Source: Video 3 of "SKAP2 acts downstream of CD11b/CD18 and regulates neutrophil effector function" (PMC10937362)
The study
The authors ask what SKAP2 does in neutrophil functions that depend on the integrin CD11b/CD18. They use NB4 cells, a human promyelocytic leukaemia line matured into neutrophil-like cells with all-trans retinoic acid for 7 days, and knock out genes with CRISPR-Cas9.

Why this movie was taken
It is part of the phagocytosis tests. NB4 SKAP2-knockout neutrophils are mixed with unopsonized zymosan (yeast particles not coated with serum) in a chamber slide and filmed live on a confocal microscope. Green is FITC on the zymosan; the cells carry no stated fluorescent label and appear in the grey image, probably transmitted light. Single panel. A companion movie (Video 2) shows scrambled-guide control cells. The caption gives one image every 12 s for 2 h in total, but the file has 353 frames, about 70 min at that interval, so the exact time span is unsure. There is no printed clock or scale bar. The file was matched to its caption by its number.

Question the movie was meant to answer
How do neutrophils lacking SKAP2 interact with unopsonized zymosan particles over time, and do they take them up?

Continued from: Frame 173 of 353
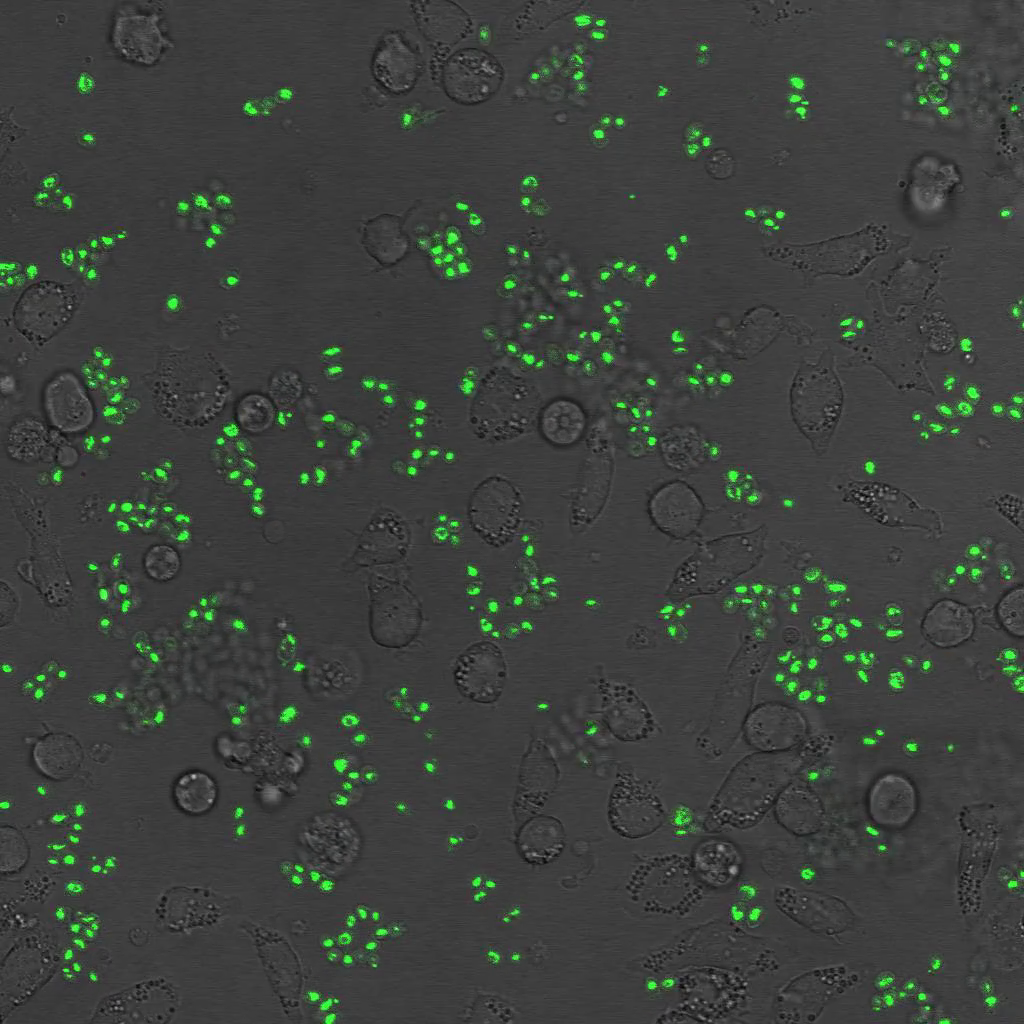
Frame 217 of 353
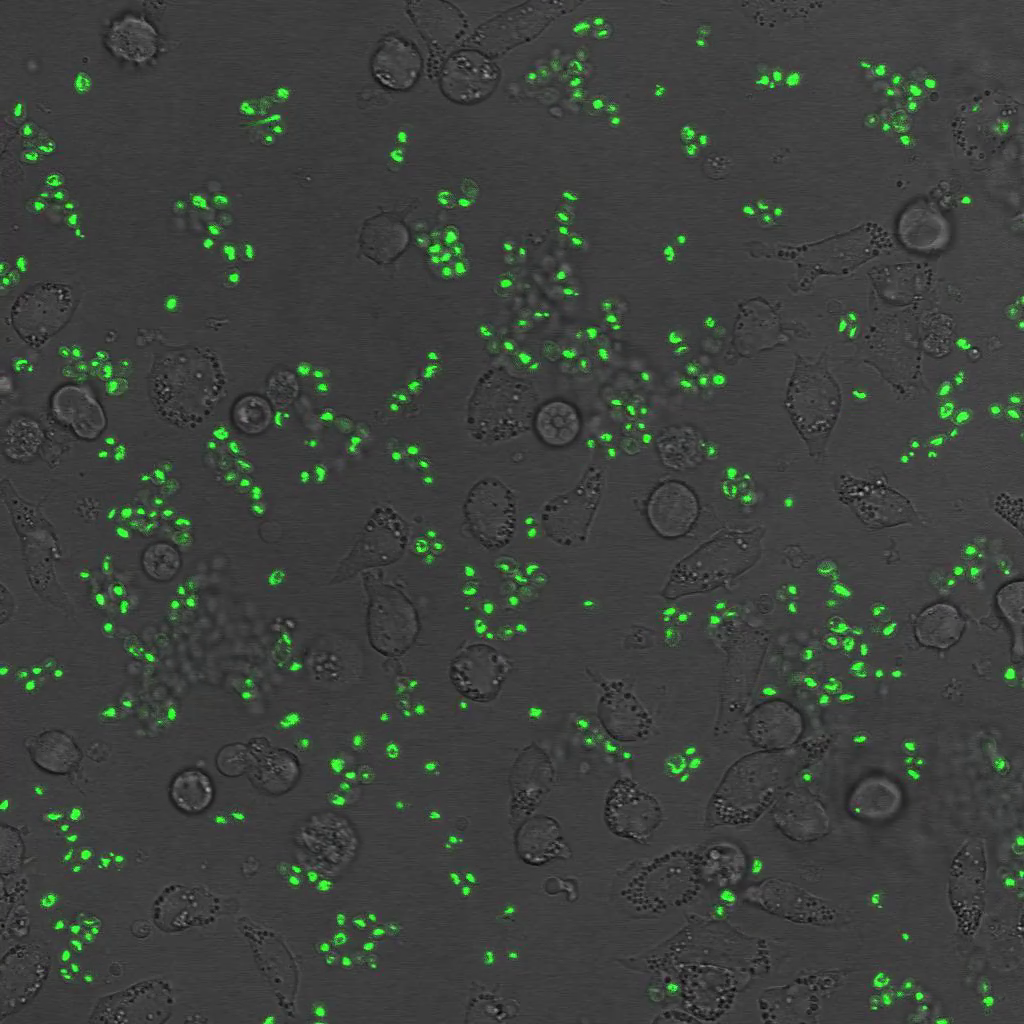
The knockout cells remain contractile, and one shows that vigorous movement against yeast is not enough for capture. Over about 9 min at the stated interval, the cell beside the left-edge zymosan repeatedly elongates, rounds and pushes out smooth lobes, probably through cortical contraction with little grip on the glass. The clump swings from its side to above it, still FITC-bright and unwrapped, so the cell may be nudging it without holding it. A vesicle-rich cell at the bottom right does better: two particles beside it since about frame 105 shift with its margin, in and out of focus, which suggests binding without a cup.

The elongated cell beside the one with internal spheres shortens into a wedge, while a right-edge cell draws out a tail ending near a particle. The candidate tethered clump moves away from the pointed cell, weakening the case for tethering. At lower left, the bubbly cluster resolves into smooth, swollen spheres, possibly a dying cell.

The particle among the vesicles of the flat cell near the upper right edge becomes the strongest candidate for uptake. It follows those vesicles as the cell changes shape and loses roughly a further half of its FITC, while free yeast and the focus of the vesicles hardly change. Phagosomal acid or oxidants could dim it, but one plane cannot show that it is enclosed.

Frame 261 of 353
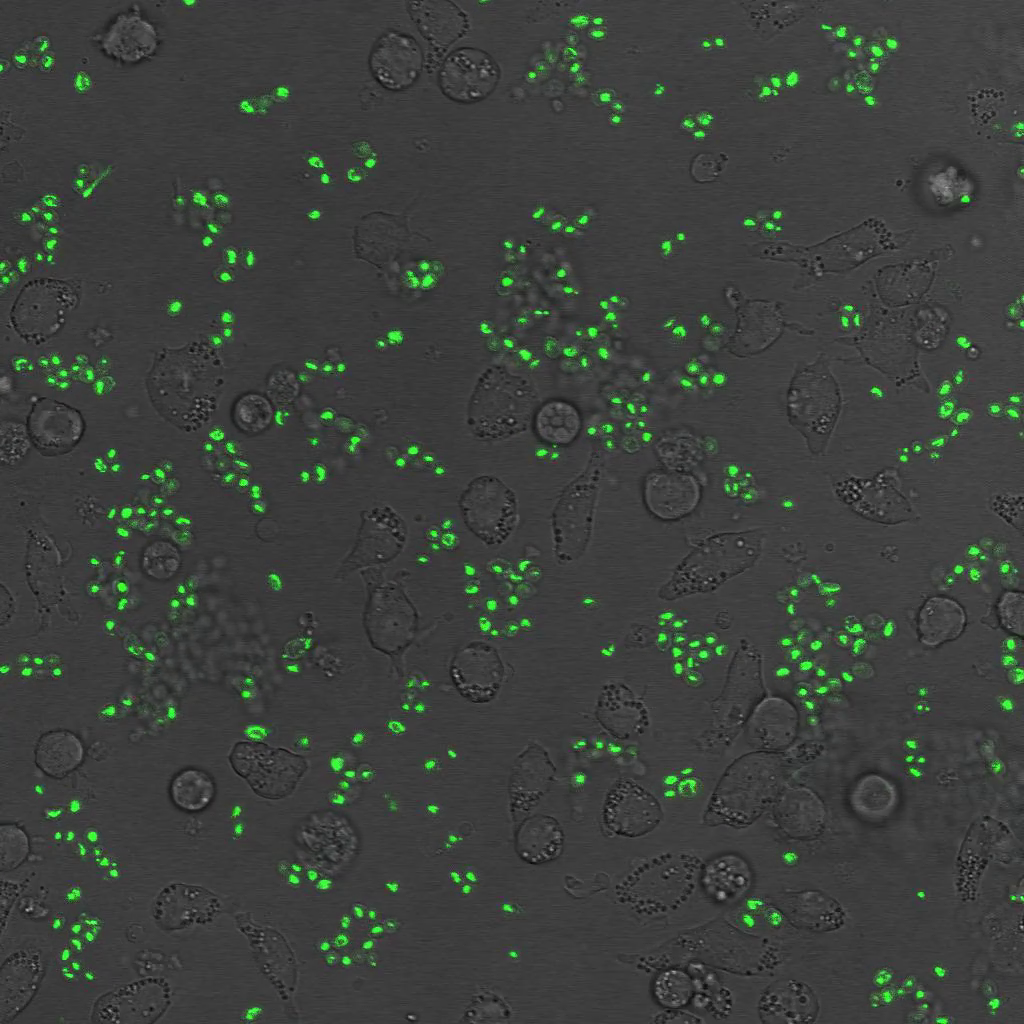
One knockout cell now seems to act directly on yeast. Over about 9 min at the stated interval, the small cell above centre flattens from a sphere into a thin sheet by mid-interval and extends fine projections toward the neighbouring compact zymosan cluster. Near the end, within about 36 s, the cluster swings round beside the cell's lower margin. Traction through bound receptors would explain this, perhaps via Dectin-1 or residual CD11b/CD18, though loosening and drift could look similar. Several particles stay FITC-bright while others leave focus, and I see no membrane close over them, so this is capture at most.

Elsewhere capture still fails. The left-edge cell keeps lobing, then rounds without wrapping its clump. The bottom-right cell that had kept two particles at its margin contracts into joined spheres late on, and the particles are gone. The upper-right candidate for uptake strengthens: its particle stays just inside the arc of vesicles and fades to about one-sixth of its earlier FITC. The swollen spheres at lower left flatten into one lobed, granular body with a smooth edge; recovery or lysis could each give this, so death remains possible.

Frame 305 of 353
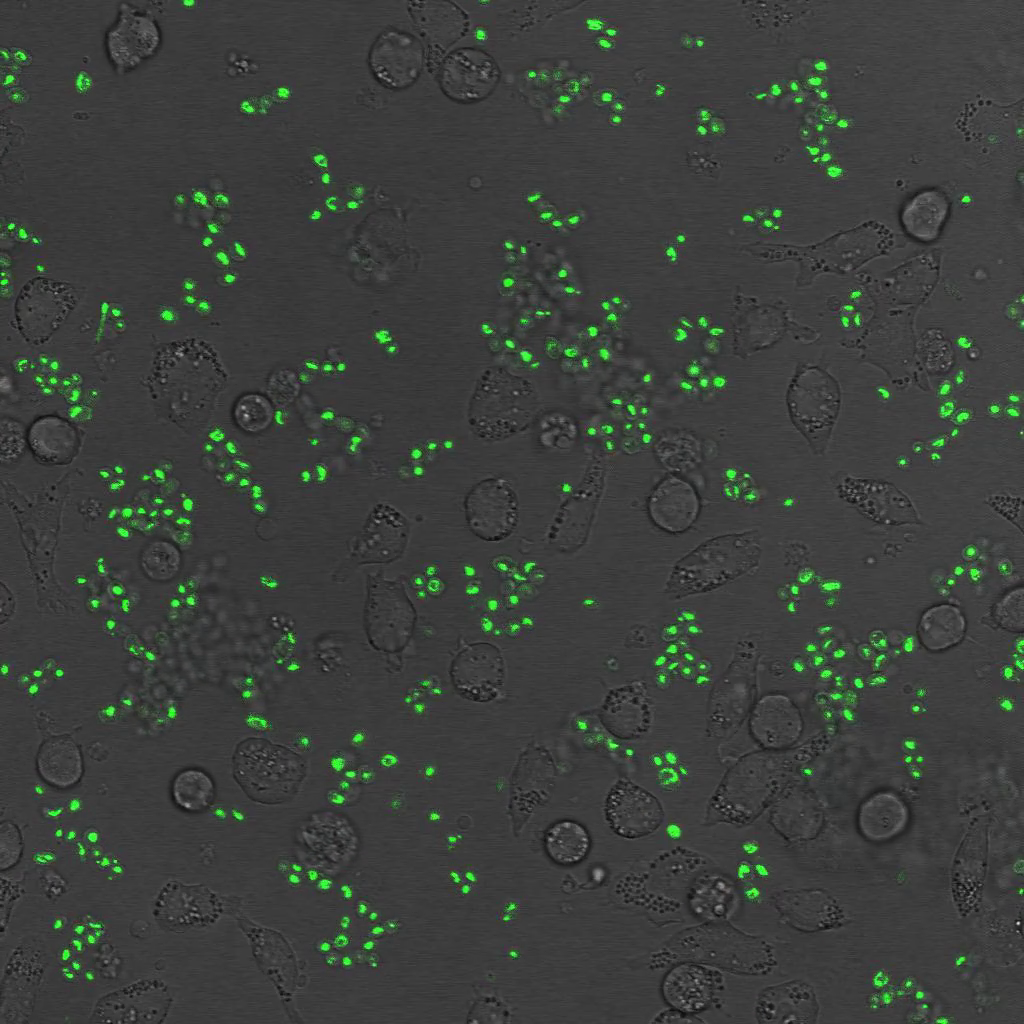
The small knockout cell above centre keeps its yeast close, but does not visibly engulf it. Over about 9 min at the stated interval, the neighbouring zymosan cluster loses most of its FITC early, partly regains it mid-interval as it works along the cell's margin, then loses it again, leaving dim, rounded bodies where cell and yeast meet. Phagosomal acid could quench FITC, but so rapid a loss with repeated recovery fits yeast leaving the focal plane better, perhaps as the cell lifts it. By contrast, the faded particle in the upper-right edge cell stays dim and still moves with the vesicles, so it remains the better candidate for uptake.

Elsewhere, adhesion and capture remain separate. The thin left-edge cell spreads into a long, branched form, so integrin-independent or residual adhesion still supports traction. The left-edge round cell stays beside bright, unwrapped yeast, and the clump near the lower-right vesicle-bearing round cell shifts along its border without a cup.

The central round cell with internal spheres loses its sharp rim within about 36 s, after mid-interval, and shrinks around its spheres while the yeast beside it stays in focus. That speed fits membrane rupture, probably of a dying cell, better than a focus change.

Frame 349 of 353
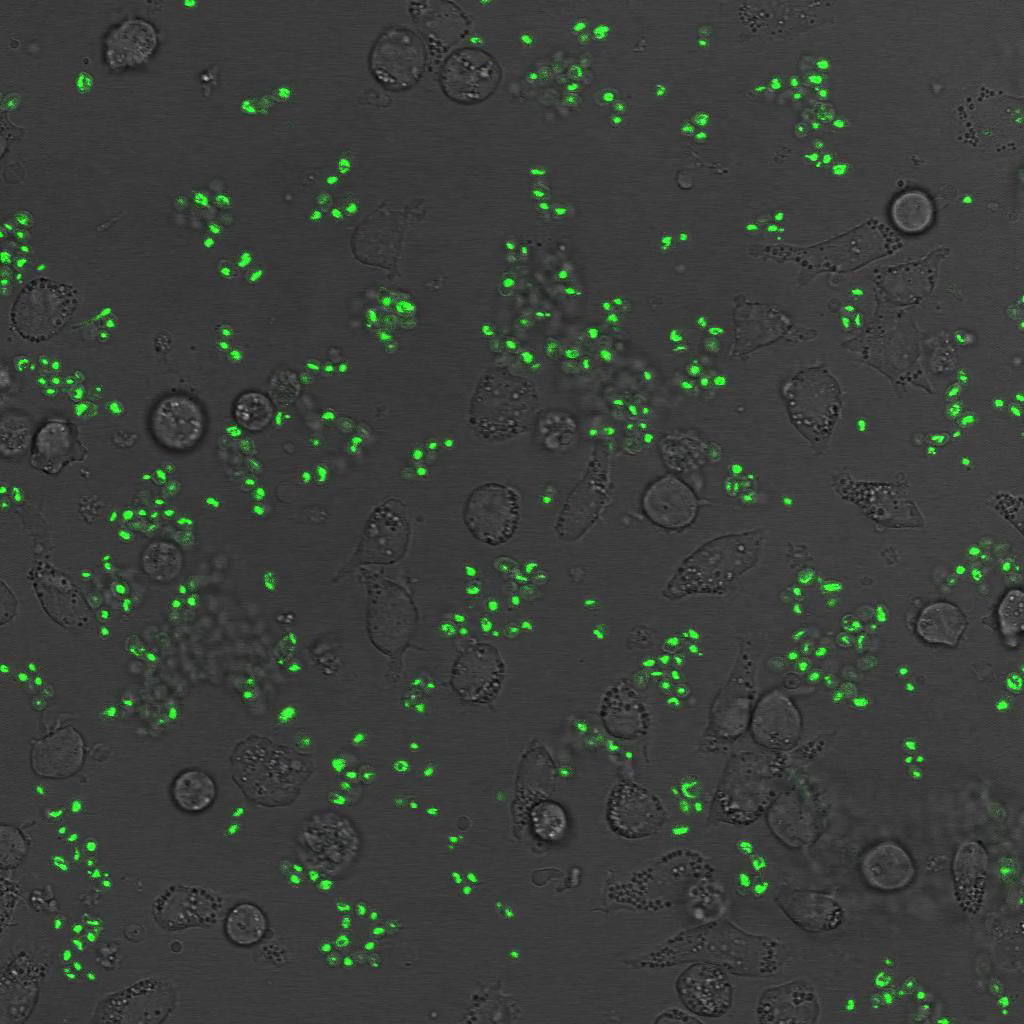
The knockout cells end the movie still able to reach yeast but mostly not to keep it. Over about 9 min at the stated interval, the spindle cell beside the lower-right round cell extends a broad lobe into the gap between two zymosan groups and bends its tip toward one. Within a few minutes it retracts to a compact oval, leaving FITC-bright yeast behind. Actin protrusion therefore works; firm receptor bonds or cup closure probably fail.

The small cell above centre loses its yeast: early on, a bright cluster, probably the same one, reappears just beneath it, and the cell is flat and apparently separate. The earlier FITC loss was therefore probably defocus rather than phagosomal quenching. Only the dim particle in the upper-right edge cell stays with its cell's vesicles as that cell changes shape.

Contraction dominates elsewhere. The vesicle-rich cell on the left and a spindle at lower left both round up late and leave vesicles behind, as if they tore free of part of their own margin, and the branched left-edge cell withdraws to an oval after several cycles. I see no cup close, so any uptake here is rare.

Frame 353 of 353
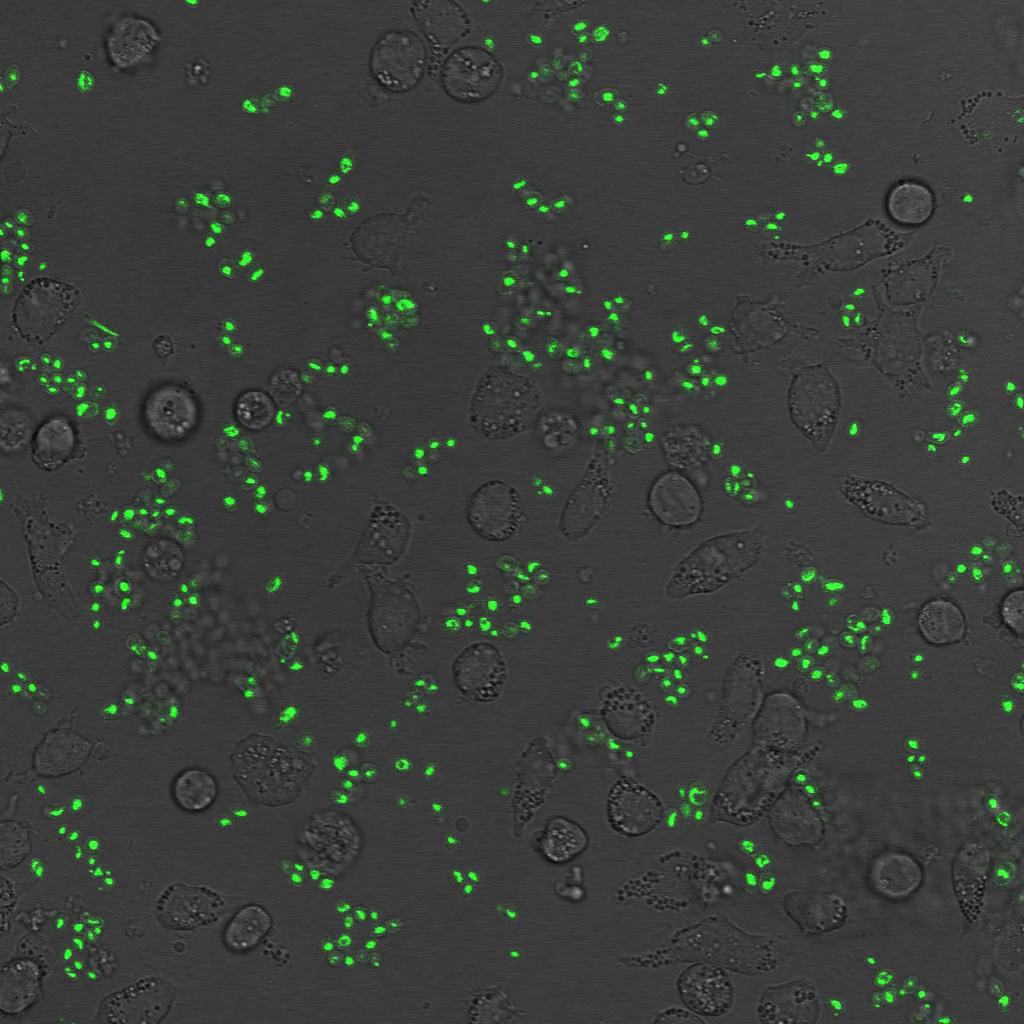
The knockout cells finish as they have behaved throughout, turning protrusions over quickly without visibly closing membrane around yeast. Over about 48 s at the stated interval, the spindle cell beside the lower-right round cell stretches back into a column pointing into the gap between zymosan groups, then shortens again, leaving them FITC-bright and outside. A cell farther up on the right draws its angular sheet into a brief tail, then a smooth oval, as expected if myosin II pulls in the rear. The left-edge cell respreads into a thin, irregular form, so its withdrawal was another reversible cycle.

Three particles brighten abruptly along the border between two lower-right cells, as they also did a minute or so earlier, so they are probably returning to focus. They may be bound, but no cup is visible. The compact cluster above centre stays separate from its flat neighbour, which rules against lasting capture there. The dim particle among the vesicles of the upper-right edge cell is still present. The movie therefore ends with motile cells, frequent contact and one probable uptake; weak CD11b/CD18 function could explain this, but the movie does not report integrin state.

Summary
The knockout neutrophils must recognise bare zymosan directly, probably through CD11b/CD18 and Dectin-1, then drive an actin cup around it. Times assume 12 s per frame and would lengthen if the movie spans 2 h. In the first minutes, cells settled, flattened and formed tails, so actin assembly and contraction work without SKAP2. They then cycled between spreading, retraction and rounding. Some collapsed abruptly: a spread cell at lower left broke into spheres at about 7.5 min, and a flat left-edge cell rounded within about 24 s near 30 min. Yeast meanwhile clumped and drifted, and many contacts broke. Two particles stayed at one bottom-right cell's margin from about 21 to 49 min without a cup and were lost when that cell contracted. Around 52 min, the cluster beside the small cell above centre swung round its margin, but by 63 min a bright cluster, probably the same one, lay separate from it. One particle, among the vesicles of a flat cell at the upper right edge, moved with them and faded to about one-sixth of its FITC between 30 and 50 min, while free yeast stayed bright. It is the one probable uptake.

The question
The knockout cells meet zymosan often, but contact is mostly brief or passive, and I saw no cup close. Frames 39, 58 and 67 show contacts lost, frames 141–217 show active cells beside unwrapped yeast, and frames 261–322 show a cluster handled and then let go. Uptake is not absent: the fading particle in the upper-right edge cell (frames 150–353) is probably internal, although its entry was not seen. In the control movie, several cells already contain FITC particles within their outlines by frame 60, some of them several particles, and more than five do at frame 120. Uptake is therefore recognisable in this assay and looks much rarer without SKAP2. This answers the question for one field of each type; the fields differ in yeast clumping, so the size of the defect needs replicate counts. Weak CD11b/CD18 engagement would fit, but nothing here reports integrin state.

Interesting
1. The upper-right edge particle fades smoothly while the vesicles around it stay in focus. An acid phagosome would quench FITC, but human neutrophil phagosomes are usually alkaline through the oxidase (PMC4401748), and mouse neutrophils without SKAP2 lose the integrin-driven oxidase burst (PMC7250567). Loss of that burst may therefore let this phagosome acidify; bleaching by oxidants or a particle just above the cell remain possible. Confidence is moderate for uptake, low for mechanism. A ratiometric pH dye and z-stacks would test it.

2. The central round cell holds FITC-negative spheres from frame 1 and loses its sharp rim within about 36 s near frame 288, while neighbouring yeast stays in focus. This fits membrane rupture of a dying cell, with the spheres as vacuoles or apoptotic nuclear fragments. Confidence is high for the sudden collapse, moderate for death, low for the spheres' identity. Hoechst, annexin V and propidium iodide would distinguish them.

3. A granular, nearly motionless cell at lower left keeps zymosan at its edge from frame 1 to 353. This could be binding without engulfment, or a dead cell and yeast both stuck to glass. Confidence is high for persistence, low for binding. Viability dye, gentle flow and CD11b or Dectin-1 blocking would test it.

